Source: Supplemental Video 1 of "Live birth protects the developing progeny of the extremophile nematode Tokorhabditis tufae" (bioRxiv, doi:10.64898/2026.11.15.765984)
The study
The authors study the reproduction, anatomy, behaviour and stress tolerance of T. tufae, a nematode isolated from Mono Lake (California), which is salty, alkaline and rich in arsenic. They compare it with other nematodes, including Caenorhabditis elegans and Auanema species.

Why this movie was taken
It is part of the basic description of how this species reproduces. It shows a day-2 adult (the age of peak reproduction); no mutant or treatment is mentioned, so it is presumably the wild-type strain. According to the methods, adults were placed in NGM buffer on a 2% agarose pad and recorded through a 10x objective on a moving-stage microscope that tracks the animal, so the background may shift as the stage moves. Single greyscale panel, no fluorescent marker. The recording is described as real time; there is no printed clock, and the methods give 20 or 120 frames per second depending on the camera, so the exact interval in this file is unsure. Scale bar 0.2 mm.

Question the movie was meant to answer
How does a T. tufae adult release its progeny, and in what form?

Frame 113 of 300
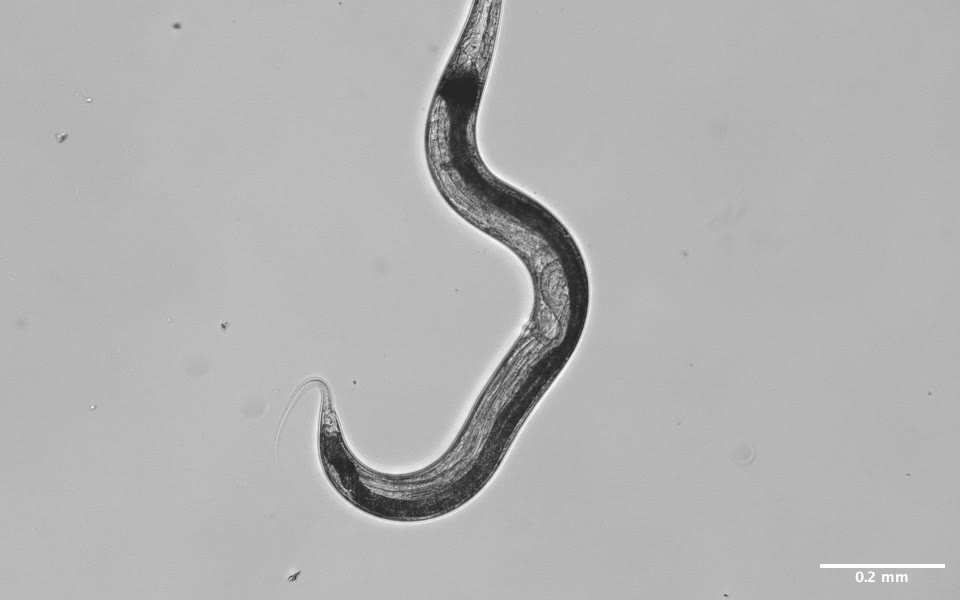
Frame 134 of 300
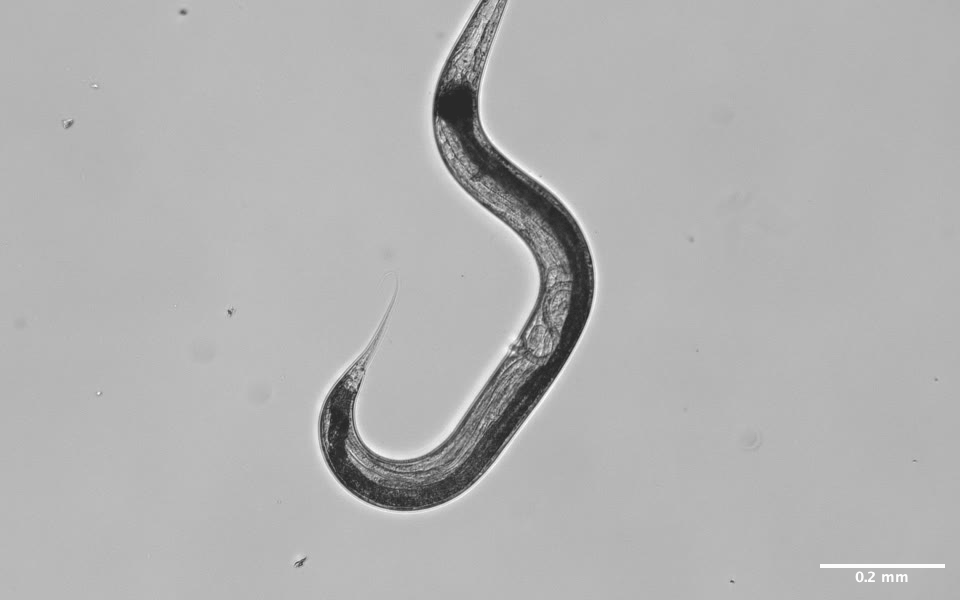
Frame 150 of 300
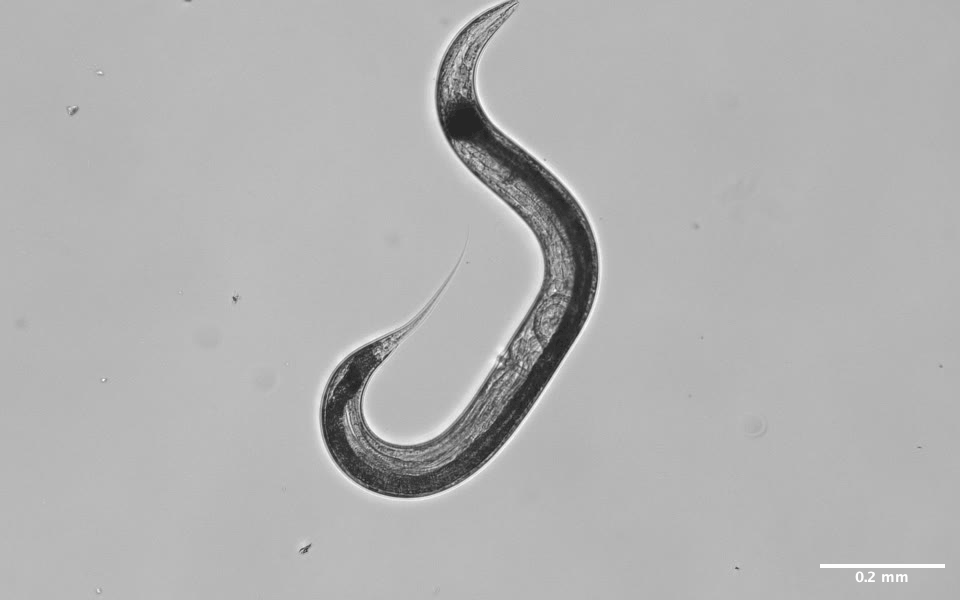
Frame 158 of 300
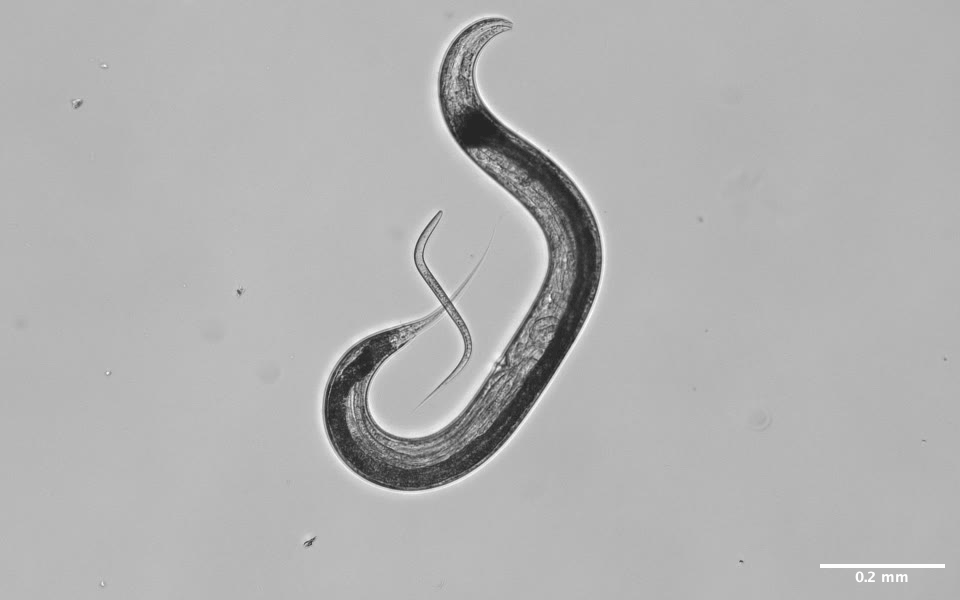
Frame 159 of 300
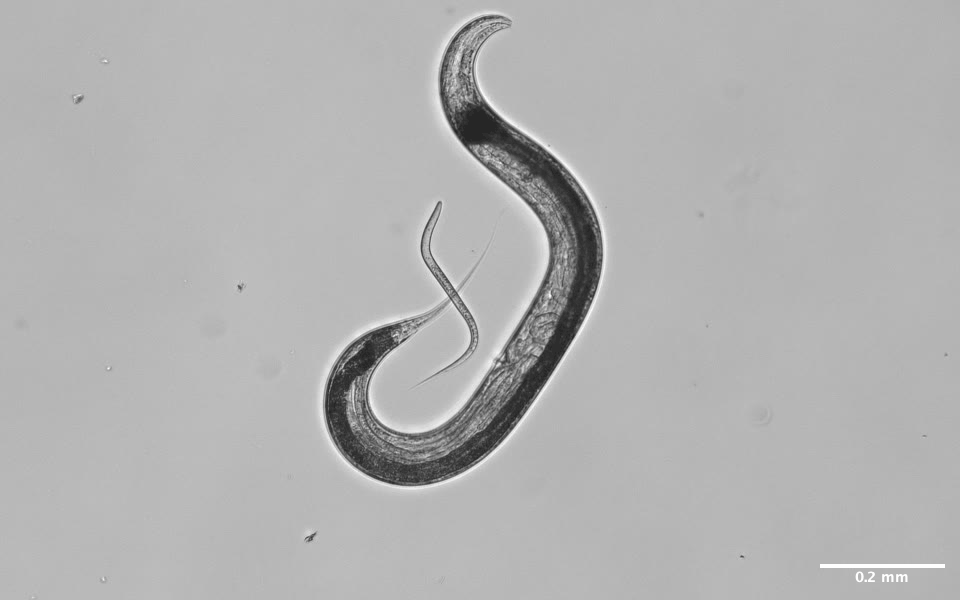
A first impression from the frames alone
The larva leaves far faster than it ever moves by itself afterwards, which suggests larva-triggered, pressure-driven ejection. Seen: a tip shows at frame 154, about 0.08 mm is out one frame later, and a larva nearly 0.4 mm long is free by 157. That is roughly 0.1-0.16 mm per frame. Later the newborn gains only about 0.06 mm over 38 frames and then makes no net headway, and its fastest tail sweep is about 0.03 mm per frame. This ratio holds whatever the true frame rate. The same larva had been lined up at the lips for at least 40 frames, and the mother's outline and bend barely change during the burst. Established: nematodes hold positive internal pressure. Inference: the larva probably opens or plugs the passage with its head, and stored maternal or uterine pressure then drives it out once resistance falls. This would reconcile a passive-looking mother with a fast exit, and would also explain why a larva leaves a detergent-killed mother, which has probably lost pressure, only slowly. Elastic unbending of the folded larva or an unseen uterine contraction are alternatives.

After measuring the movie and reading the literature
Newborn worms leave living mothers in bursts
In five of five filmed births from living mothers the T. tufae larva left in a sudden burst, and in the one filmed birth from a dead mother it came out slowly, but whether pressure in the mother drives the burst was not tested.

The tests that would decide the cause, exit speed from depressurised or paralysed mothers and with paralysed larvae, were not available. What follows supports a fast exit; pressure and larval triggering are untested.

In the main movie about 25 um of larva is out at frame 154, 76 at 155, 137 at 156, and all 368 um at 157. The largest step, at least 232 um in one frame, is about seven times the fastest later head step of this one newborn (33 um; a check, tracker partly verified). No frames are repeated there.

The timed high-speed movie, one birth, shows more. The first 150 um emerge at roughly 1-3 mm/s; the body then shoots out, peaking at 8.7 mm/s; then the larva hangs by its tail for about a tenth of a second. Around release its head moves at about 2.5-3.5 mm/s, so at fine time resolution the excess of exit over other motion is only about threefold. The stall, and bending of the emerging larva in two other births, speak against a purely passive ejection.

A burst is present in five of five births from living mothers (main, SV2, SV3, SV5 wild type, SV5 Unc), by eye only in SV2. The Unc larva in a living Unc mother starts slowly and then bursts, less strongly than wild type. In the one birth from a detergent-killed mother the larva takes about 75 source frames instead of 3, if both panels share one rate, with obvious body waves. Even so, it too speeds up late, from 1.4 to 13.7 um per source frame. Detergent may also have changed the sphincter or the larva.

I favour a two-step birth: larval effort engages the opening, then something that depends on the living mother speeds the rest out (0.55). Stored pressure as that motor is one option (0.3), beside muscle contraction, sphincter relaxation and elastic unbending. Larval thrust alone remains possible (0.3). Maternal outline change was not resolvable.

The authors report vulval opening under 0.1 s, a sphincter-like ring, help from larval locomotion and a contribution from both parties; their slower rate after detergent is births per hour. I found no exit kinetics or pressure in what I read; Fig 1A and Supplemental Fig 1 were not opened. Pressure-dependent expulsion is already proposed for C. elegans eggs, so this would be a new case of a known kind.

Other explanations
1) Larval thrust alone: the larva pushes or straightens against the uterine wall and speeds up once the thick part is through. For: active S-posture (Fig 5B-C), Fig 6E, births from 76% of dead mothers (Fig 6F), fast head motion in SV3, late speed-up in the dead-mother birth. Against: 1 of 1 Unc larva still bursts; 1 of 1 dead-mother birth has no comparable burst. About 0.3 as the whole cause, and very likely a contributor. 2) Elastic unbending of the folded larva: tail re-bending follows release; not separable at 120 fps. About 0.2 as main cause. 3) Brief uterine or vulval contraction: muscles not imaged; cannot be excluded. 4) Sphincter relaxation that only lowers resistance (the authors' sphincter idea): explains a slow exit from a dead mother without pressure. About 0.3, overlapping with 1. 5) Dropped or spliced frames: not supported; difference values are ordinary, and SV3 has its own clock.

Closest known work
Nearest opened: PMC12633729 (keyword passages). C. elegans egg release is proposed to need a high-inside hydrostatic pressure gradient (worms about 140 kPa), blocked by hyperosmotic shift. Same: internal pressure in expulsion. Differs: eggs, not live larvae. Left as new: the time course of a live larva's exit, and the contrast of five live-mother births with one dead-mother birth; the pressure idea itself is not new. PMC8363662 (keyword passages): T. tufae description, with a sphincter muscle at the vaginal-uterine junction; no exit mechanics in those passages. PMC10325857 and PMC5142809: search openings only. Four searches found no paper on exit speed or pressure in nematode live birth.

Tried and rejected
Automatic background subtraction in SV3 failed because the mother drifts; replaced by eye-traced lines. Automatic tracking of the SV5 wild-type newborn locked onto a static object and is not used, so later swimming speed was tracked in 1 newborn only (main movie). Mother-area change was too small and confounded to test pressure release. The last dead-mother step is negative (-2.5 um per source frame), which shows tracing error. SV5 and SV6 display frames are not shown to share a clock, so their rates are not compared in absolute units.

